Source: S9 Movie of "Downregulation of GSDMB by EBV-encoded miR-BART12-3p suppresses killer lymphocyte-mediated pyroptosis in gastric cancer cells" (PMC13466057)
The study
The authors co-culture human gastric cancer cell lines, with or without EBV, with killer lymphocytes, and test whether an EBV-encoded microRNA, miR-BART12-3p, affects how the cancer cells respond.

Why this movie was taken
It is the negative control for a companion movie of cells given a miR-BART12-3p mimic. AGS cells (EBV-negative human gastric adenocarcinoma line) were transfected with a negative control mimic, pre-stained with calcein-AM (green) and co-cultured with unstained NK-92MI cells (a human NK cell line); the methods give about 4 NK cells per target cell. Single panel, green fluorescence over a transmitted-light image. Labels in the first frame point to a green "AGS-mimic NC" cell and to an "NK" cell. The methods state one image every 5 min; the printed clock runs from about 5 s to 4 h 25 min. Scale bar 25 µm.

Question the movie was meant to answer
What happens to control-mimic AGS cells, in shape and in calcein signal, during co-culture with NK cells, and when? If cells die, what does their death look like?

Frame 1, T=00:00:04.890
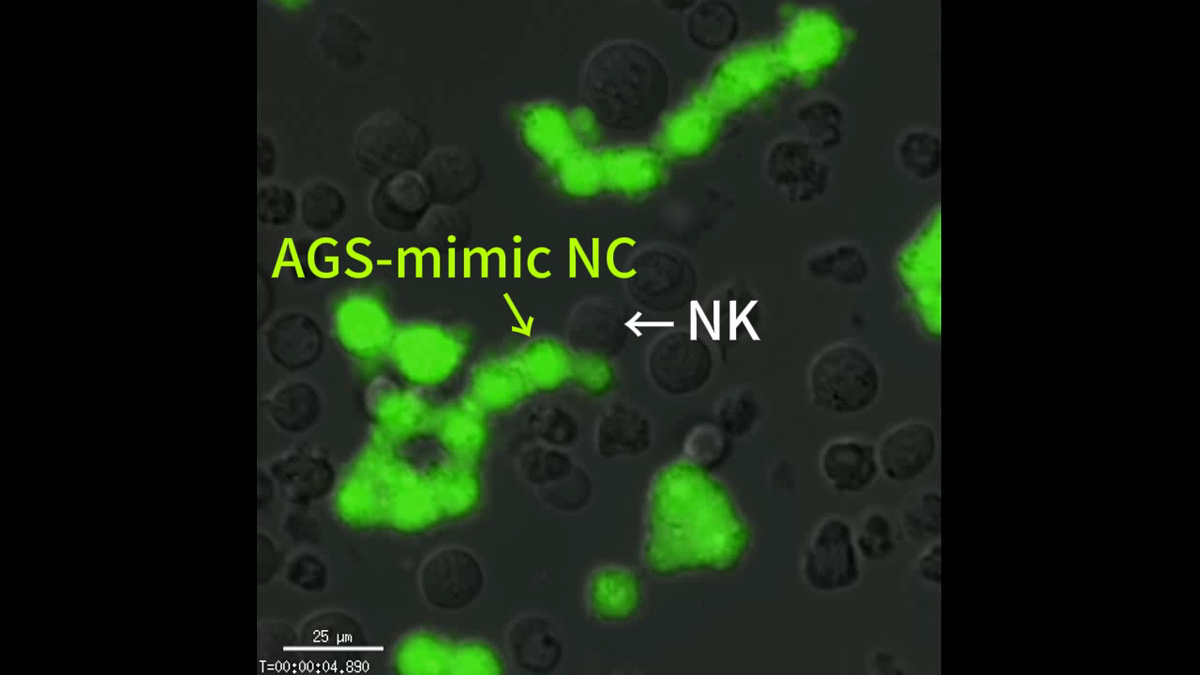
The AGS gastric epithelial cells are alive at the start: their esterases have cleaved calcein-AM into calcein, and their intact plasma membranes hold it in, so the cell bodies are brightly and fairly evenly filled. They cling to one another in chains and compact islands, one surrounding a dark gap, as adherent epithelial cells do; a few are rounded, and small calcein-filled protrusions on the upper chain could be early blebs or just loosely attached edges.

The unstained cells around them are mostly NK-92MI. Many are smooth and round, while others are shrunken, lobed or granular, probably NK cells in poor condition. Several already touch AGS cells, including one at the tip of the triangular island, but contact alone does not show that an immune synapse has formed.

In other work, NK cells that recognise a target polarise their granules and release perforin and granzymes, or engage death receptors. Membrane rupture would empty a target of calcein abruptly; classical apoptosis would shrink and bleb it while dye is initially retained. Because these EBV-negative cells carry only a control mimic, the movie sets the baseline response to NK attack without miR-BART12-3p. No AGS cell has evidently lost its dye yet.

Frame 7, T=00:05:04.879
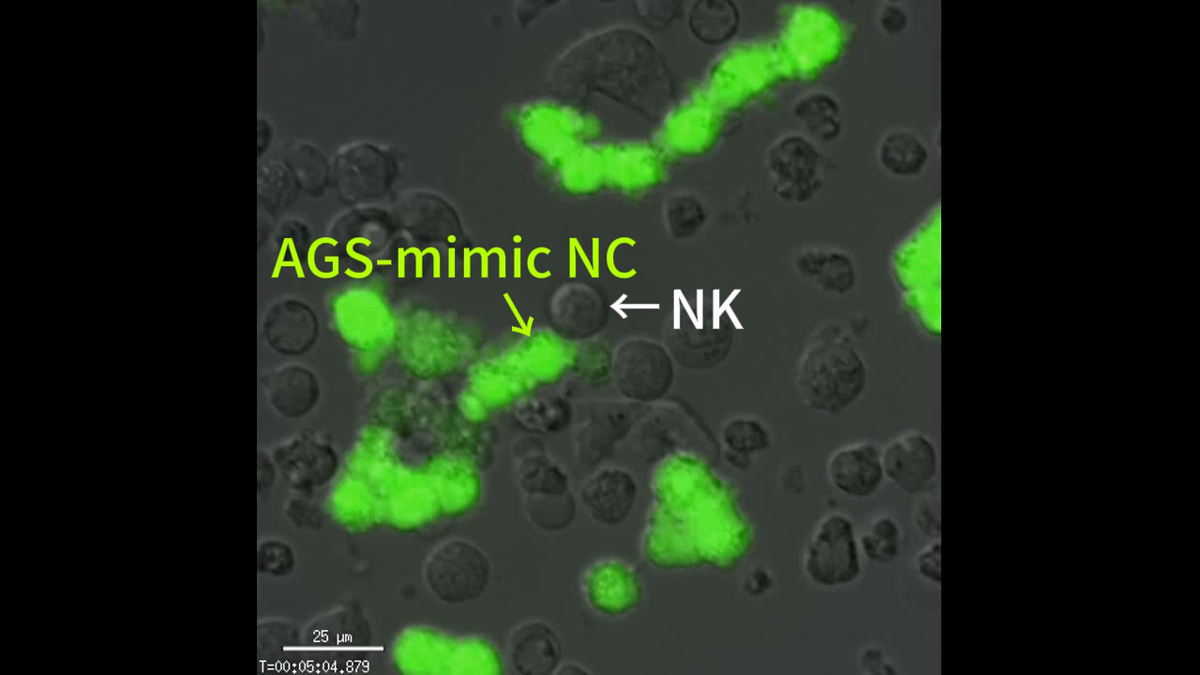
Some control-mimic AGS cells have already lost plasma-membrane integrity: within five minutes, the cells along the upper side of the ring-shaped island go from full to nearly empty of calcein, and a rounded cell above them loses much of its dye. Their neighbours stay bright, so focus drift or bleaching cannot explain this. The emptied cells persist as granular remnants without obvious shrinkage, which fits lytic permeabilisation better than classical apoptosis, although the early steps could have been missed between images.

Perforin-mediated killing is plausible, since an unstained round cell lay against this part of the island at the start, but no granule release is visible and prior damage remains possible. The small cell at the tip of the labelled chain, dimmer than its neighbours from the start, also loses most of its dye and turns granular, with unstained round cells now close on two sides. The labelled NK cell has moved against the still-bright AGS cell next to it. Large, thin-edged unstained profiles near the upper chain and triangular island could be spread cells or membrane balloons; their origin is unclear.

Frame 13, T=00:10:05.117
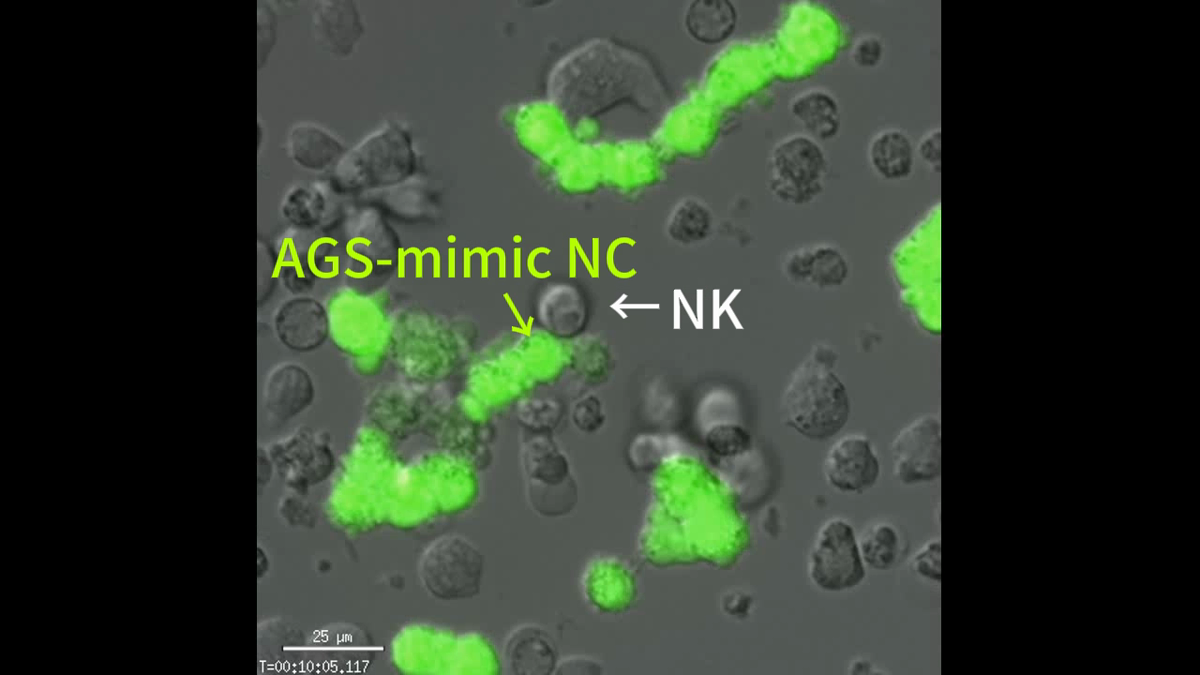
The leak has not spread: no further AGS cell abruptly loses its dye in these five minutes. The cells already permeabilised in the ring-shaped island stay in place as granular remnants, and the rounded cell above them fades a little more, its residual calcein now patchy. The dye left behind is probably trapped in organelles or bound to debris. Directly adjoining cells remain bright, so membrane failure is cell by cell.

The unstained cells, presumably mostly NK cells, are far more active. Those in the upper-left cluster change from rounded to elongated, polarised shapes, as crawling lymphocytes do, and several rounded bodies, partly out of focus, now gather at the tip of the still-bright triangular island. The labelled NK cell keeps contact with its AGS neighbour, which holds its calcein, so five minutes of touching has not been lethal here. The large profile by the upper chain has contracted into a bent, granular body, which favours a motile cell over a passive membrane balloon.

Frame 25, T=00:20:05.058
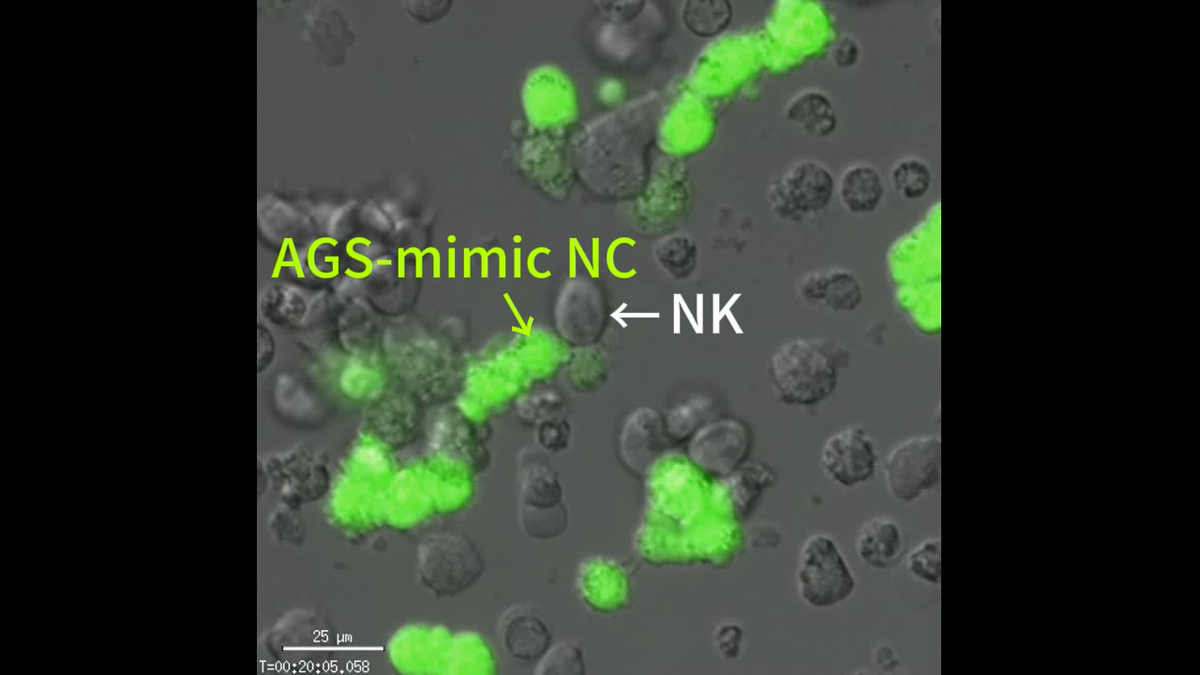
Control-mimic AGS cells are again losing membrane integrity one by one, now in the upper chain. Between 10 and 15 minutes one cell there empties abruptly of calcein, and by 20 minutes its neighbour has followed. Both become granular remnants that keep much of their size, without the shrinkage and dye retention expected of classical apoptosis. The chain breaks apart as they fail, leaving its end cell rounded but still full, while a small calcein-filled vesicle moves away sealed.

The large unstained cell moved into the bend of this chain and now lies between the two remnants. Its movement and the order of deaths suggest serial killing, probably by perforin, but it is large for an NK cell and its identity is unproven.

At the ring-shaped island, unstained cells crowd a rounded AGS cell that was bright at 15 minutes; it is now a smaller, blurred glow, having lost dye, been pushed out of focus, or both. Contact remains insufficient by itself: the labelled AGS cell and the triangular island stay bright beside their NK cells.

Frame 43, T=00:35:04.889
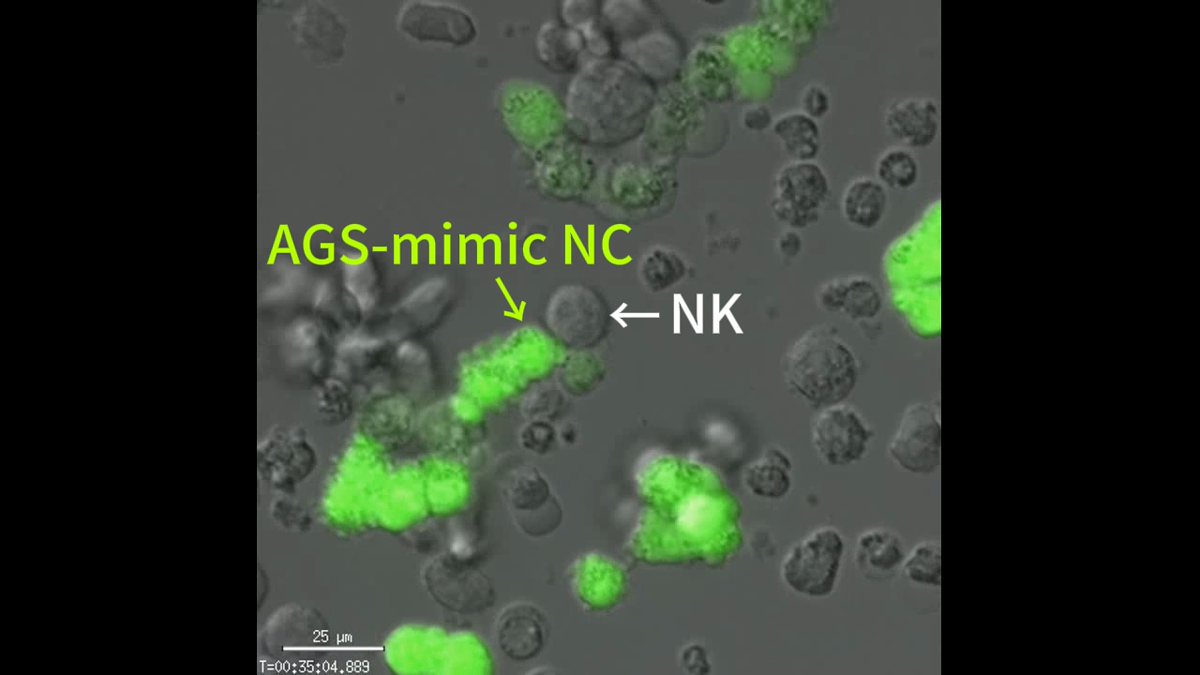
Death now runs through almost the whole upper chain of control-mimic AGS cells. By 25 minutes the cell just beyond the bend and the next one along have emptied of calcein and the outermost cells are already fading; by 35 those are granular and have lost about half their dye. The rounded cell at the opposite end stays full until 30 minutes, then loses about half its dye within one interval, after the large unstained cell has pressed against it. That sequence strengthens the case for serial killing, although other unstained cells also gather there.

Smooth membrane balloons now bulge from several cells. Most are clear, on emptied granular bodies, but by 30 minutes a dimmed cell toward the outer end carries balloons that still hold calcein, so its membrane has probably leaked only partly or resealed. Water entry through an injured membrane would produce such swelling, so death looks lytic. Perforin injury or gasdermin pores (pyroptosis) could both cause it; the movie cannot separate them.

The blurred cell at the ring-shaped island fades away, making dye loss likelier, though defocus may contribute. Killing remains patchy: the labelled AGS cell stays bright beside its NK cell, and the triangular island keeps its calcein as its visitors shift position.

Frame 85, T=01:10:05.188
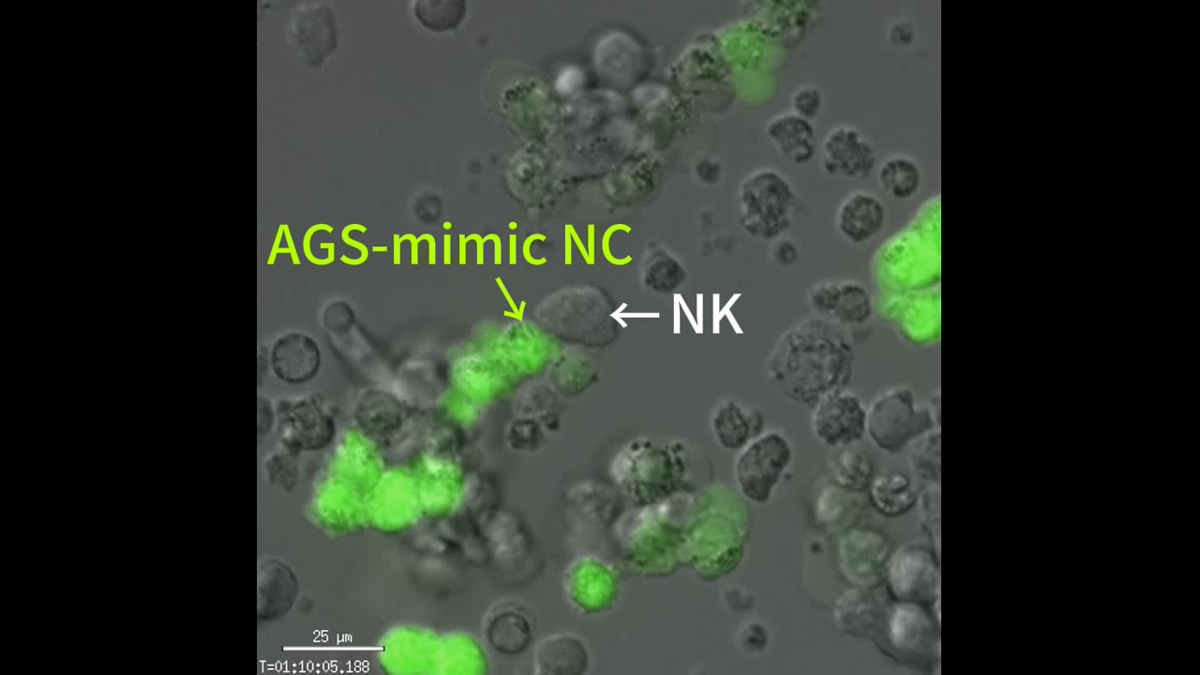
The triangular island, unharmed through half an hour of contact, now succumbs. Unstained cells, probably NK cells, press against it. By 45 minutes its control-mimic AGS cells are rounding and separating, and the lower cell is dimming. The upper cell stays fairly full until 50 minutes, is half-emptied at 55, and by 60 to 70 minutes is a granular remnant with a clear membrane balloon. Its neighbour swells smooth while keeping some calcein. This slower leak suggests fewer or smaller pores, or partial membrane repair, but swelling and balloons still point to lysis. The lag probably reflects time needed for stable synapses or repeated sublethal hits; cytotoxic T cells can kill tumour cells by adding up such hits (PMC8410835).

The motile unstained cluster has shifted toward the gap between the labelled AGS chain and the ring-shaped island. The labelled NK cell, a single smooth profile, lengthens along its target to about 21 µm, as a polarising cell or one preparing to divide might. That AGS cell remains bright but has dimmed slightly, and from about 60 minutes a faint calcein-filled balloon shows on its side, an early sign of injury. The small round cell near the dying island stays full. The large body in the upper chain's bend now looks more like several crowded cells, so serial killing by one cell is less certain than I suggested.

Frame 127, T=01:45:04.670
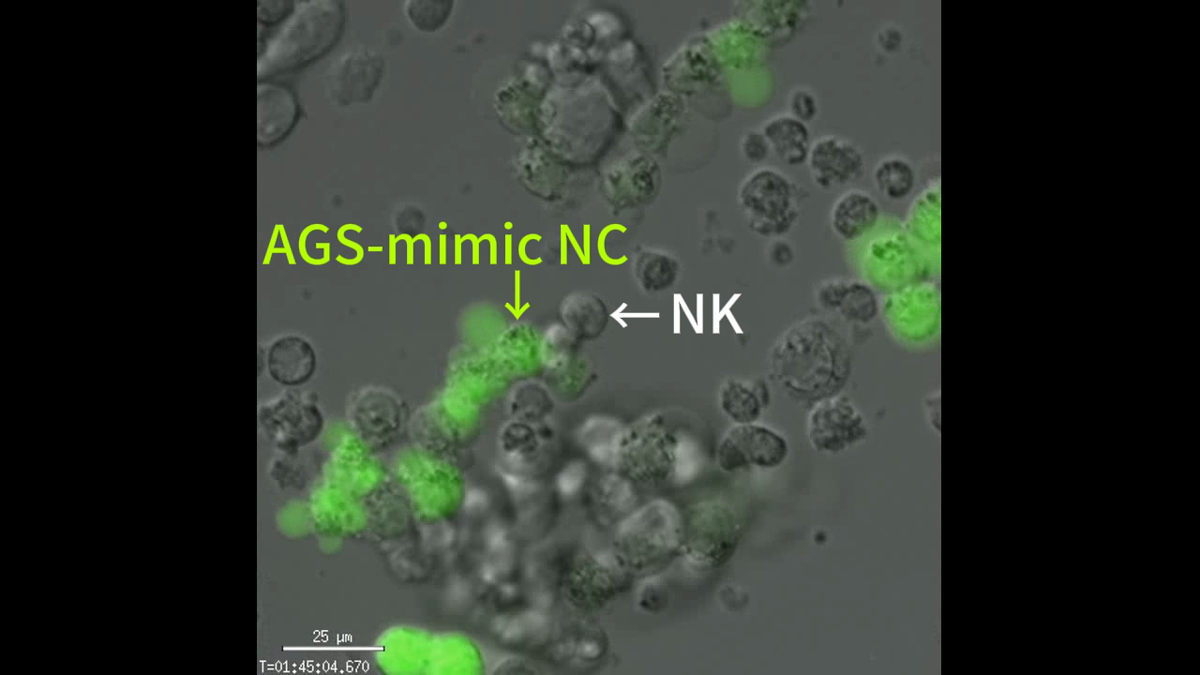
The NK cells, presumably the unstained motile cells, now attack as aggregates. Clusters from beside the ring-shaped island and the far side of the triangular island converge and merge around its remnants by 95 minutes; the latter moves inward together with two dim AGS ghosts that died outside the imaged area. As they arrive, the small round control-mimic AGS cell there, still full at 90 minutes, empties to a granular ghost within one interval, as does the middle cell of the ring-shaped island. Their synchrony with crowding suggests that many simultaneous contacts raise the chance of a lethal hit, though the synapses are not visible.

The labelled AGS chain takes a slower course: the balloon on its side, dimly filled with calcein, enlarges steadily while the cell bodies turn granular and dim slightly. Similar balloons form at the outer ring-shaped island and, by 105 minutes, the far island. Dye inside them shows that their membranes are still at least partly sealed, so this is probably sublethal injury before rupture.

The labelled NK cell is replaced by two smaller round cells by 75 minutes. It had kept one smooth outline for about 45 minutes before, so division is likelier than separation of overlapping cells, though no chromosomes are visible. The AGS pair away from the clusters stays full.

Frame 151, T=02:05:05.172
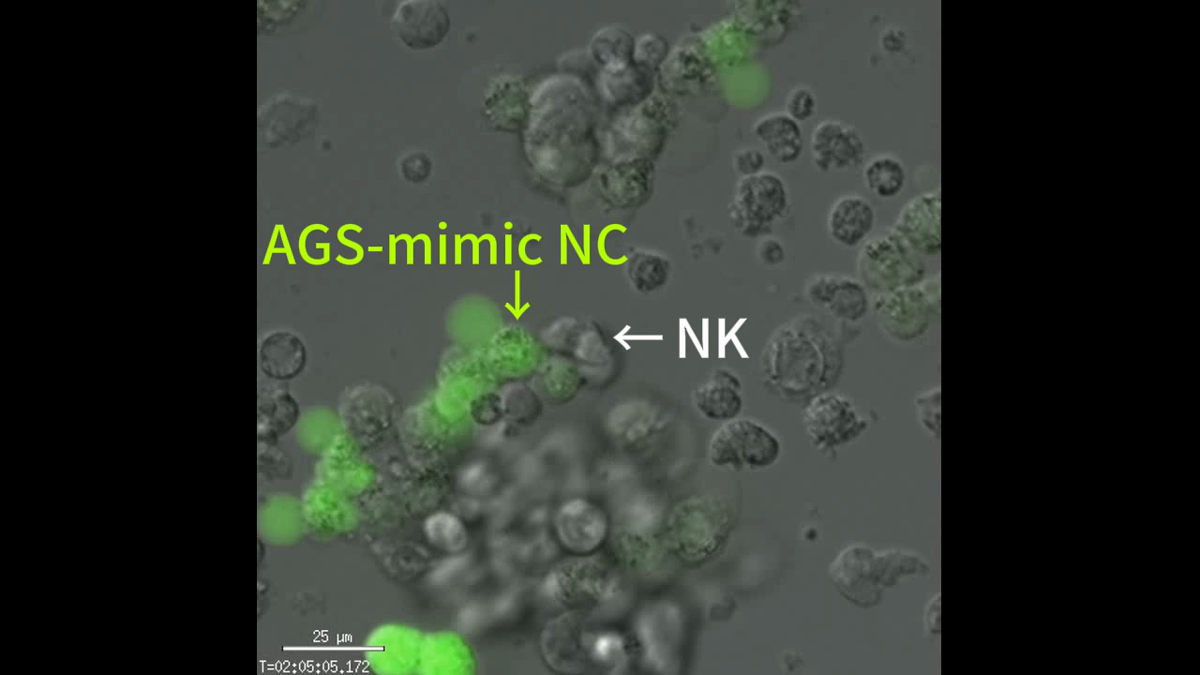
Control-mimic AGS cells that were ballooning or turning granular now cross from injury to membrane failure. In the far island, two of the three visible cells empty of calcein by 110 minutes and the third, still bright then, by 115. The inner bright cell of the ring-shaped island also empties by 110. All persist as granular ghosts without marked shrinkage, so death still looks lytic. In the far island, dim balloons preceded this loss, supporting my reading of them as pre-rupture injury. Only a few small, granular unstained cells are seen there and no large cluster, but the island runs out of the imaged area, so NK contact on its hidden side cannot be excluded.

Ballooning need not end quickly in rupture: the labelled AGS chain keeps its balloon and much of its calcein, and the outer ring-island cells stay bright as theirs enlarge, probably through continuing water entry into membranes that are still partly sealed. The labelled NK cells remain motile, elongating and shifting toward the dim tip cell, while the large aggregate rearranges around older remnants. The separate AGS pair stays full and smooth, so bleaching cannot explain the sudden losses; slow bleaching could be hidden because the pair sits at the display's brightness ceiling.

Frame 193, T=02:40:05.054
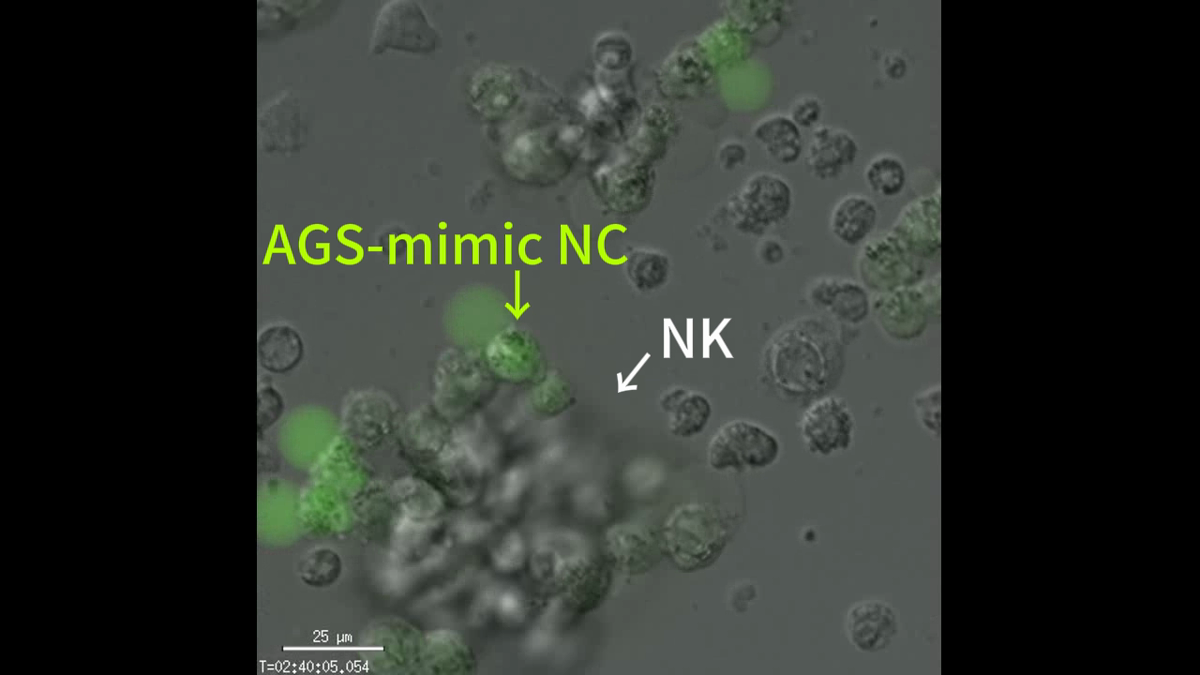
Control-mimic AGS cells that had resisted for two and a half hours now lose membrane integrity within ten minutes. The smooth pair is still full of calcein at 150 minutes, but by 160 both cells are dim, granular ghosts, with no balloon seen beforehand. The motile aggregate, presumably mostly NK cells, had been churning beside them, so their earlier survival probably reflected limited effective contact rather than resistance.

Over the same ten minutes, the middle of the labelled AGS chain empties. Two small unstained cells had pressed against it until about 140 minutes and were gone by 145, so a lethal hit may precede leakage by minutes. Slow failure of already injured membranes is equally possible.

The labelled AGS cell keeps much of its calcein, though its balloon has dimmed, suggesting a slow leak or dilution by swelling. Its NK companions leave after 150 minutes, probably joining the aggregate. The outer ring-island cells still retain dye beside their balloons.

